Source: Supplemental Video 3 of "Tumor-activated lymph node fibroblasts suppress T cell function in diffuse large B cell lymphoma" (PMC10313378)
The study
The authors use patient samples and a mouse model of spontaneous DLBCL (IμHABcl6, Bcl6 expression targeted to mature B cells) to examine fibroblastic reticular cells (FRCs), the specialised fibroblasts of lymphoid organs, and how they interact with T cells.

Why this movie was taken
It is one of a set of motility assays in which T cells are placed on FRCs of different origin. Here, murine CD3+ tumour-infiltrating lymphocytes (TILs) isolated from the spleen of IμHABcl6 mice were put on a monolayer of FRCs from wild-type mice; a companion movie uses FRCs from IμHABcl6 mice. Single panel, greyscale transmitted-light time-lapse, with no fluorescent marker. Imaging time is stated as 1 h; the frame interval is not given and no clock is printed. A white scale bar is at top right, but its length is not given. Individual cells are not labelled in the frames.

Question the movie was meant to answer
How do the TILs behave on this fibroblast monolayer, in their movement and shape?

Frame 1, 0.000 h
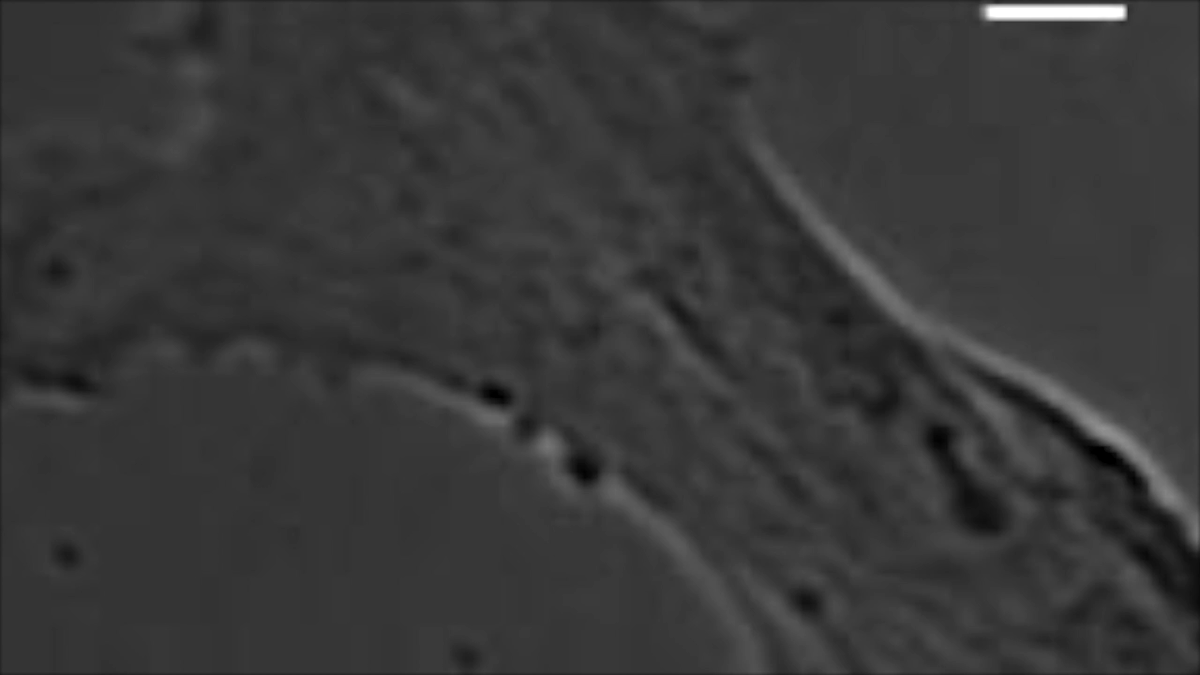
The fibroblastic reticular cell is the substrate here, and tumour-infiltrating T cells are the travellers. One or a few wild-type FRCs spread across the field, their concave free margins drawn taut between adhesions, as contractile fibroblasts do under actomyosin tension. Fine parallel striations along the long axis are probably stress fibres. The layer is not confluent here, so bare substrate flanks the FRCs on both sides.

In lymph nodes, FRCs build the network T cells crawl along, supplying CCL19 and CCL21, which signal through CCR7. On lymph node stromal monolayers, T cells need Gαi signalling to polarise and LFA-1 binding to stromal ICAM-1 to travel (PMC4865483). A motile T cell typically has an actin-rich front and a trailing uropod. The assay asks whether CD3+ TILs from Bcl6-driven lymphoma still do this on healthy stroma, which would help separate a stromal defect from one fixed in the T cells.

No definite TIL is in view at the start. A dark, dumbbell-shaped body lies within the FRC near its far margin, but it lacks the bright rim that a thick, rounded lymphocyte would give, so it is more likely part of the fibroblast, perhaps nucleoli. The compact dark bodies on the opposite margin also lack a rim and are probably FRC edge structures or debris. One frame cannot show motility.

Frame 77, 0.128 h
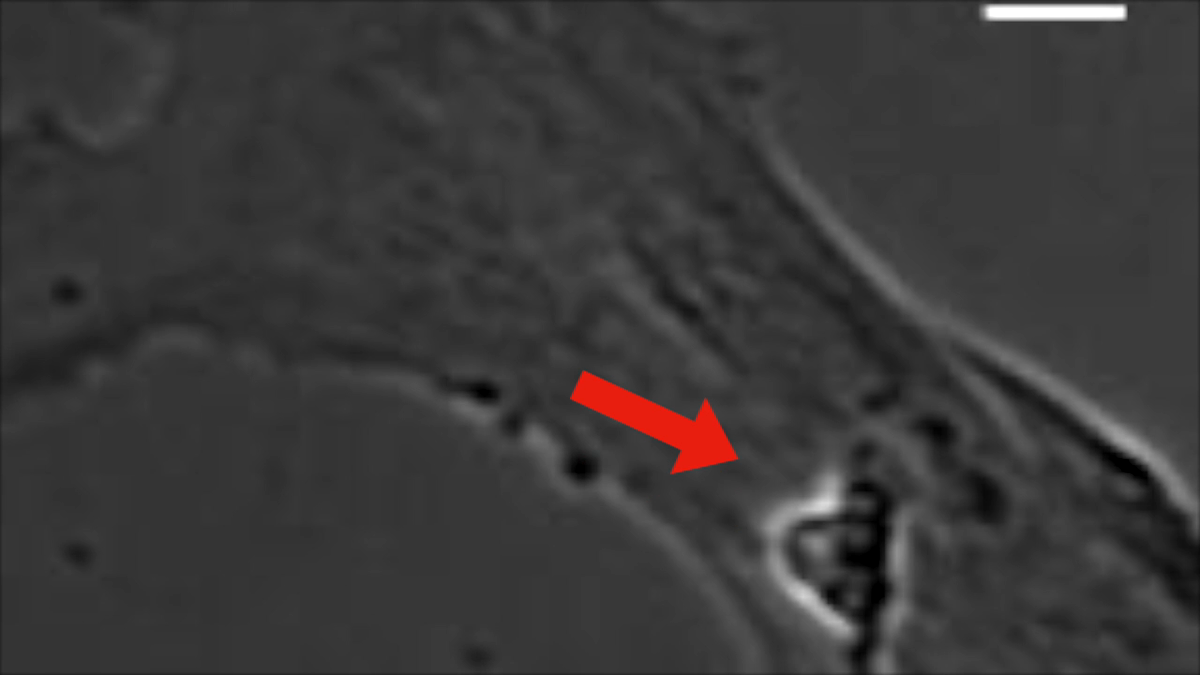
T cells have now arrived, and the one on the FRC is strongly deformed. The arrowed cell, almost certainly a TIL, enters along the fibroblast and within about a minute and a half lies well onto it, with a broad, angular body, a short projection toward the dumbbell-shaped body in the FRC and a narrow process trailing out of view. That shape and its inward advance fit a polarised crawling cell, probably driven by actin at the front and myosin contraction at the rear, with integrin–ligand contact giving grip. A faint pale arc ahead of it may be a thin lamellipodium, but it lies beside that dumbbell and could be an FRC outline instead.

Two other cells, over bare substrate, are round and bright-rimmed. Each crosses part of the field within about two minutes, up to about one diameter per half minute, without losing its round shape, so they were probably drifting. This hints that FRC contact favours spreading, but it is only three cells.

The dumbbell stays put as the TIL moves beside it, as expected of a structure in the FRC. The fibroblast itself barely changes, apart from slow remodelling of its far margins.

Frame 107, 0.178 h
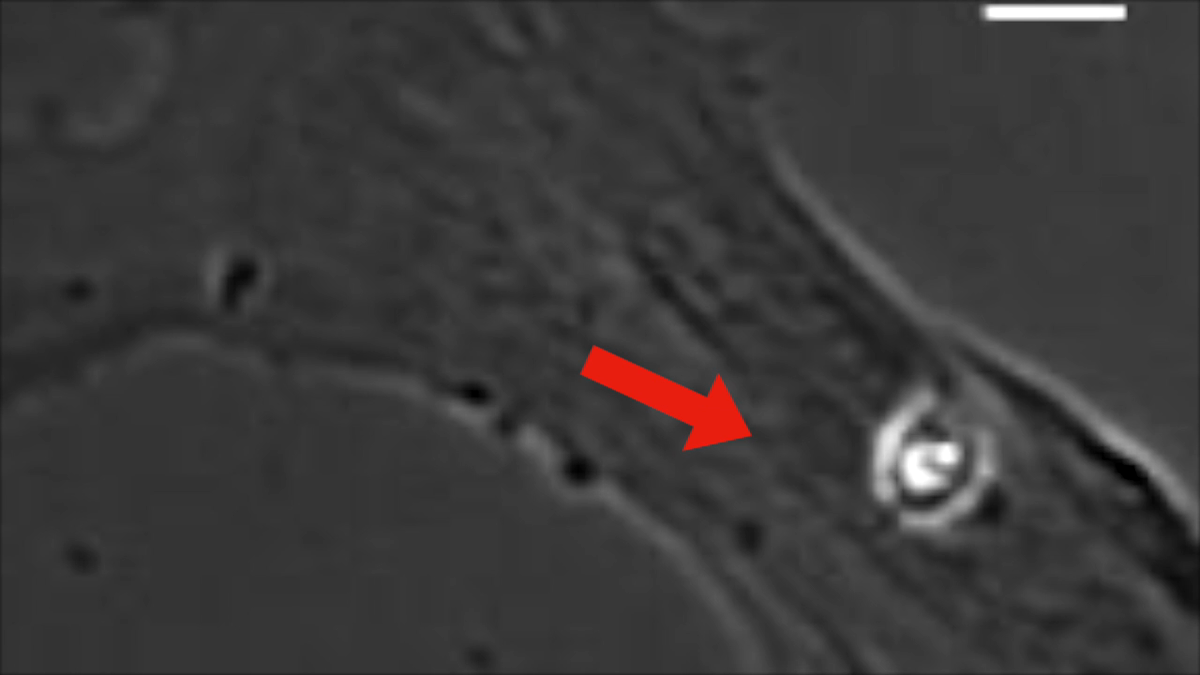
The TIL stays on the FRC, reorients, and then abruptly rounds up. It first advances by about half a body length and draws in its trailing process; its body occupies the site of the earlier pale arc, which fits that arc having been a leading protrusion. The advance then slows while the edge ruffles on one side. New projections form toward the FRC's far margin, with a small tail briefly opposite them, and the cell elongates across the fibroblast's long axis to reach that margin.

Within the next half minute the TIL becomes compact and bright-centred, as expected of a thicker, less spread cell. Probably actin-driven protrusion failed to hold there and cortical myosin pulled the cell in; partial detachment would look similar. Whether this is a pause or lasting loss of polarity is unclear.

A small dark body moves away from the TIL's vicinity across the FRC, perhaps a shed fragment or drifting debris. The FRC barely changes, so the shape changes probably arise in the TIL itself.

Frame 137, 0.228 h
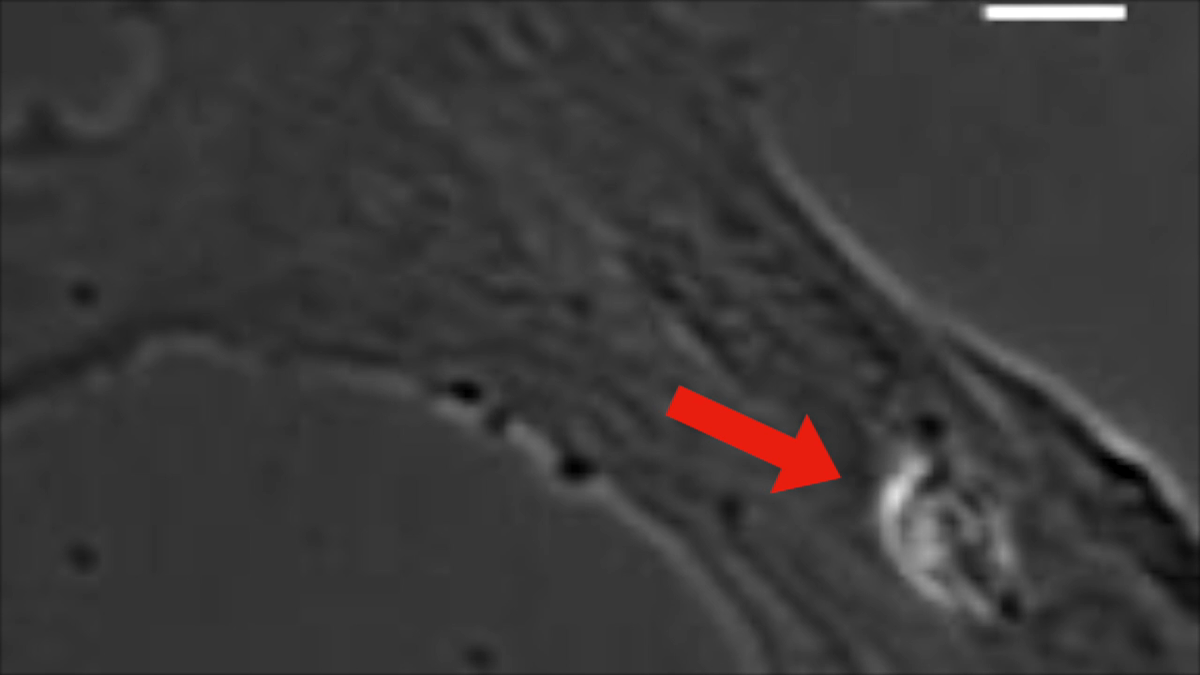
The TIL recovers from rounding, so that episode was a pause, not a lasting loss of polarity. It stays compact for about half a minute, then sends a projection toward the FRC's far margin and withdraws it within the next half minute. It flattens, with small projections on that same side, contracts again into a bright, compact body, and finally elongates along the fibroblast's long axis. Nearly all of its net advance, about half a body length, comes in this last step.

This looks like repeated probing: actin-driven protrusions that fail to stabilise are probably retracted by cortical myosin until one direction holds. Alignment with the FRC may reflect contact guidance, though one cell cannot show that. The small dark bodies at its two ends could be a uropod tip, adhering debris or FRC features.

The dark body that left earlier disappears from view, and a cell-like clump passes briefly over bare substrate; both were probably drifting. The FRC itself barely changes.

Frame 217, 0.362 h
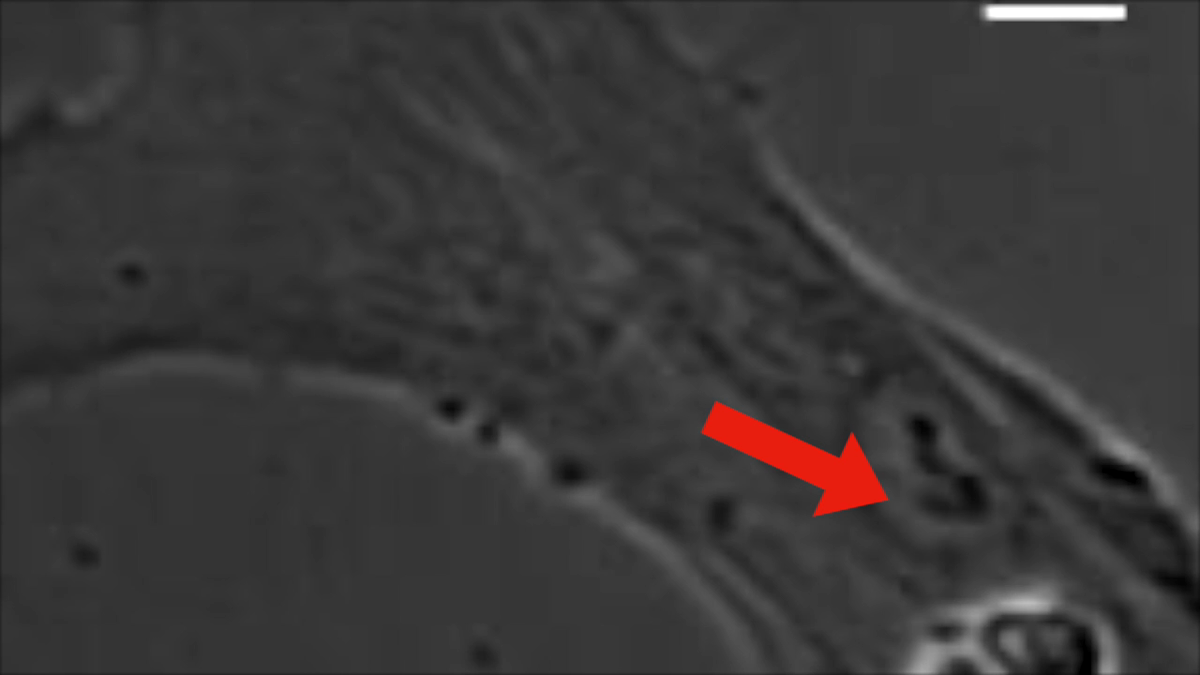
The TIL crawls off the region it had been probing, then stalls near the edge of view while its front and rear keep changing places. It rounds up with a short tail pointing along the FRC, moves about two-thirds of a cell diameter farther along over some two and a half minutes, and becomes a teardrop with a narrow process toward the far margin. It then ruffles on the opposite side and stretches across the fibroblast into a hand-mirror shape, with a round, bright-rimmed body toward the near margin and a waisted, dark tail toward the far one. Within the next minute this layout flips: the body lies toward the far margin and the taper points to the near one. Actin protrusion and myosin contraction are probably still competing between directions, so shape change brings little net advance. The two-lobed form could also be a second cell arriving, since part of it is out of view.

Its departure shows dark bodies within a pale oval outline, most likely nucleoli in the FRC nucleus, including the dark spot that lay at the TIL's upper end.

Another cell crosses bare substrate rapidly, staying round, probably drifting. This again fits FRC contact favouring deformation, though unattached cells are a weak comparison.

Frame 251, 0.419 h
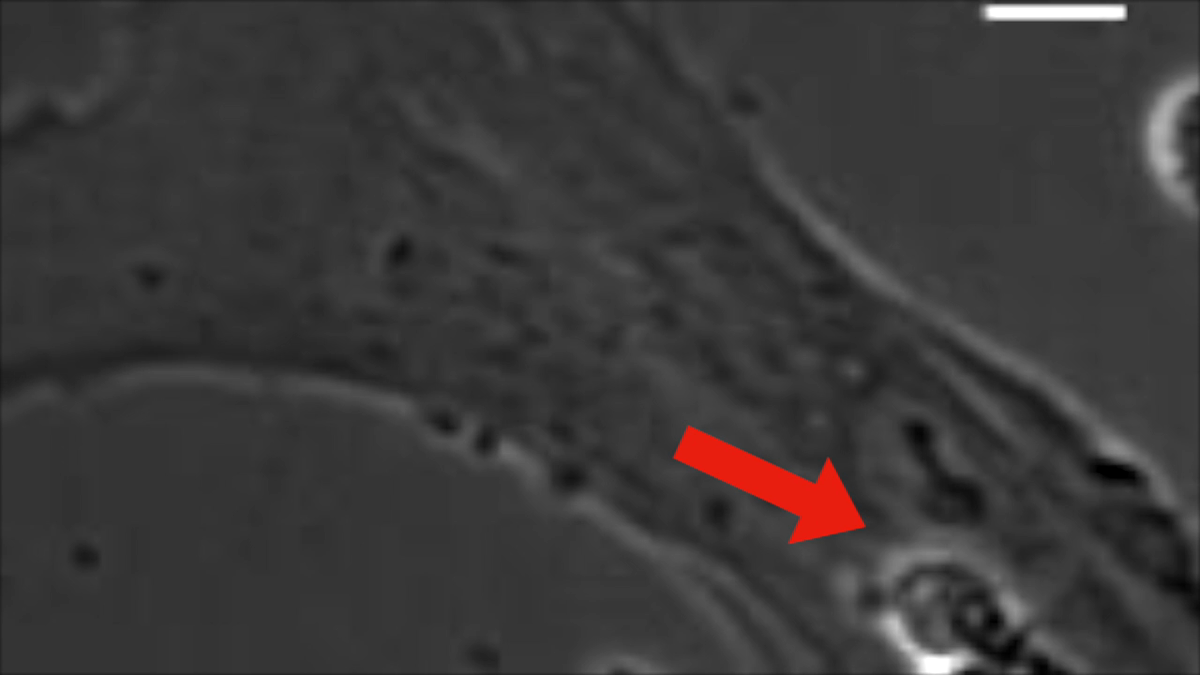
The TIL reverses, moving about half a body length back toward the FRC nucleus, and repolarises as it goes. For about the first two minutes it is broad and lobed across the fibroblast, at one point split by a deep cleft into a bright and a dark lobe. It then narrows abruptly, within about half a minute, and lengthens along the FRC axis into a rounded body facing the nucleus with a narrow, dark extension behind. That layout fits a new front with a trailing uropod, so one competing protrusion probably won while myosin contraction drew in the rest. A small knob on the near-margin side suggests probing continues. The TIL so far patrols a short stretch of the FRC rather than travelling steadily along it.

A second rounded cell probably abuts the TIL at the edge of view: after the cleft, a bright wedge persists beneath the body, with a curved dark edge below it. The lobed stage may therefore be two cells touching, and their contact could contribute to the TIL's change of shape.

Over bare substrate, a rounded cell shifts erratically, as expected of loose attachment. The FRC stays spread, its nucleoli visible, with at most a slight outward creep of one concave margin.

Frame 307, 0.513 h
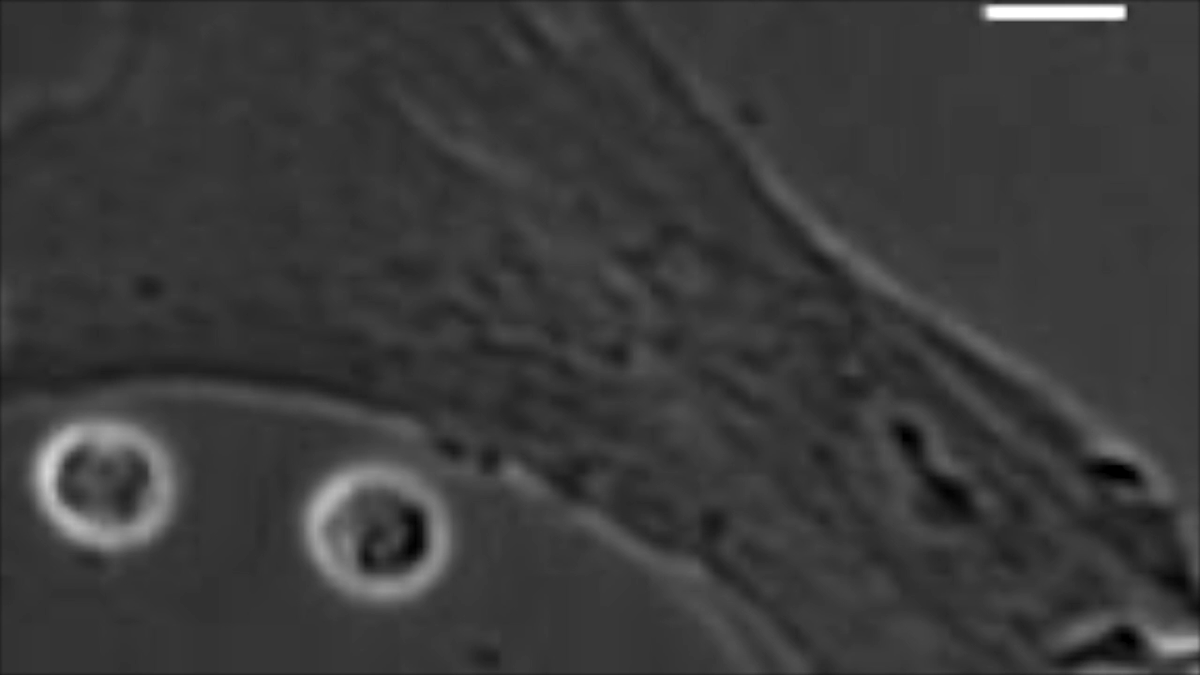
The TIL does not keep its new polarity: it reverses and leaves along the FRC. For about a minute and a half it shifts only about a quarter of a diameter, toward the near margin rather than nearer the FRC nucleus, as a rounded front with a tapering tail. Within the next minute it narrows into two beaded lobes, then flattens and stretches along the fibroblast, and its body moves back the way the tail pointed. It then slips largely out of view, trailing a thin process that probably reflects a rear still adhering through integrins. The former tail side probably became the new front, so the earlier front had won only briefly. Before the reversal a second rounded outline shows beside the tail, so another cell touches or nearly touches the TIL and could have influenced the turn. The dark, angular shape at the edge at the end could be the TIL's rear, a fresh protrusion or that other cell.

Round cells pass over bare substrate in changing positions. One overlies the FRC margin out of focus and is gone within a minute, so it was probably floating above. Deformation therefore seems to need firm attachment, not mere overlap. The FRC's near concave margin creeps slightly outward, suggesting slow spreading.

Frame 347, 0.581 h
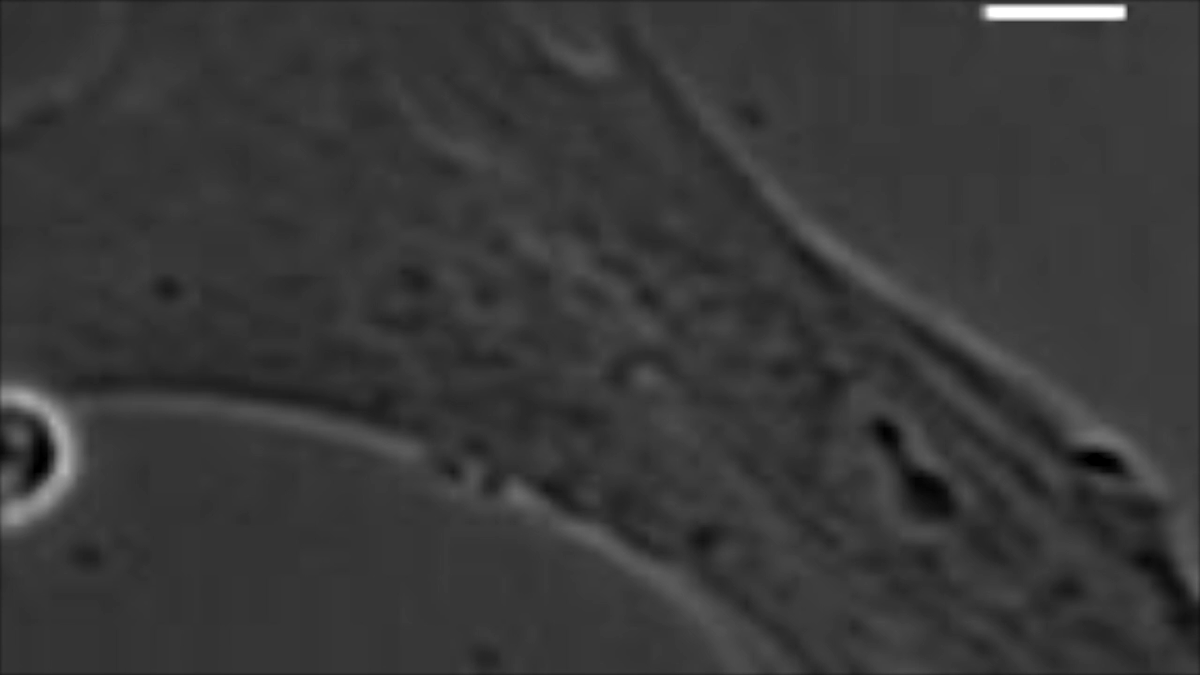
The TIL completes its departure: within about two minutes its last visible edge slides off along the FRC and does not return. The rear therefore probably detached cleanly, as expected when myosin contraction and integrin release finish a step, and the dark shape at the edge was more likely this cell, or one beside it, than a fixed FRC structure.

No crawling T cell then remains on the visible FRC. Over bare substrate, round cells travel one after another in the same direction beside its near margin, about half to just over one diameter per half minute. They stay round and unpolarised, and their internal texture shifts as if they turn, so medium flow or rolling fits better than crawling. One touches the margin without spreading, so contact alone, at least brief contact, does not trigger deformation.

The FRC remodels slowly and steadily. Its nucleoli drift about one-eighth of a TIL diameter away from the TIL's exit over the whole interval, the far-margin corner moves the same way, and the near margin keeps creeping outward, while marks on bare substrate stay put. The gradual pace suggests slow contraction or migration of the fibroblast rather than sudden recoil after the TIL left.

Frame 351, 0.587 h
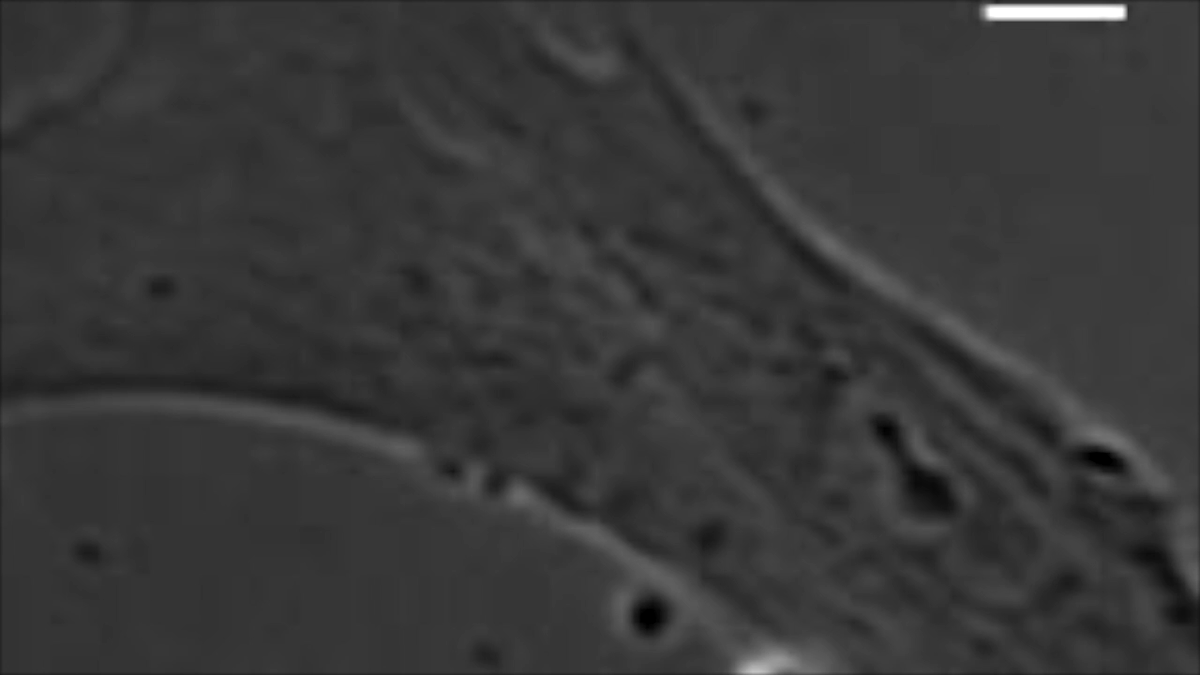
The FRC carries no visible crawling T cell over this half minute, while unattached bodies keep turning over along its near margin. The round cell that touched this margin is gone, leaving the fibroblast edge smooth and continuous where it sat. Such rapid loss fits weak or absent integrin-mediated adhesion, with medium flow carrying the cell off. It supports the earlier view that brief contact does not make a TIL spread.

Farther along the same margin, a compact, dark body much smaller than that cell appears over bare substrate, perhaps a cell fragment or a small dying cell. Beside it, a bright rim just enters view at the FRC edge, probably another rounded cell. Neither can be linked to the cell that left.

The FRC shows no resolvable movement of its nucleoli in so short an interval. Its margins and striations are also unchanged, consistent with stable adhesion and tension.

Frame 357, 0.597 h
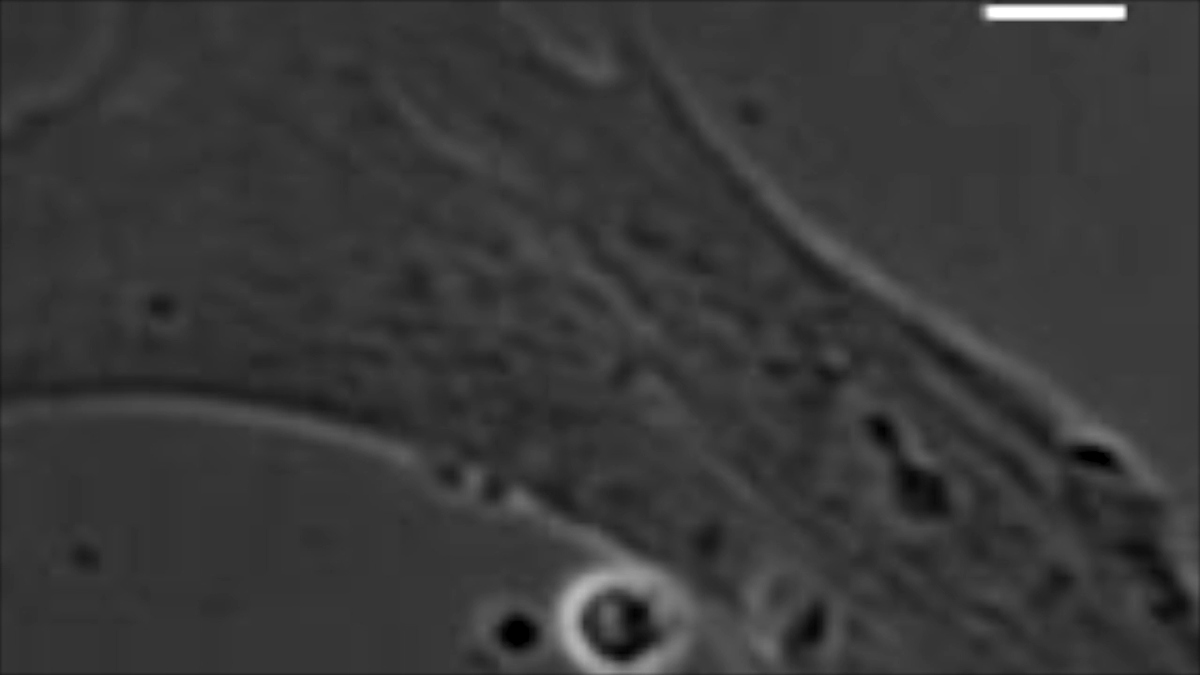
The unattached cells keep moving past the FRC, and one possible new contact with the fibroblast appears. The bright rim seen earlier proves to be a complete round cell. Within about half a minute it has moved roughly one diameter and lies against the FRC's near margin, with a dark, granular interior and no protrusion or tail. The small dark body beside it shifts a similar distance in a similar direction, which suggests that medium flow carries both. Only one new image covers this interval, so it cannot show whether the round cell has attached.

Just inside the same margin, a body with a dark, slanted core and a faint pale outline now overlies the FRC. Its lack of a bright rim could mean a flatter TIL starting to spread, but an out-of-focus cell floating above or a dying cell would look similar. The FRC's nucleoli and margins hold their positions, so the arrivals cause no visible contraction.

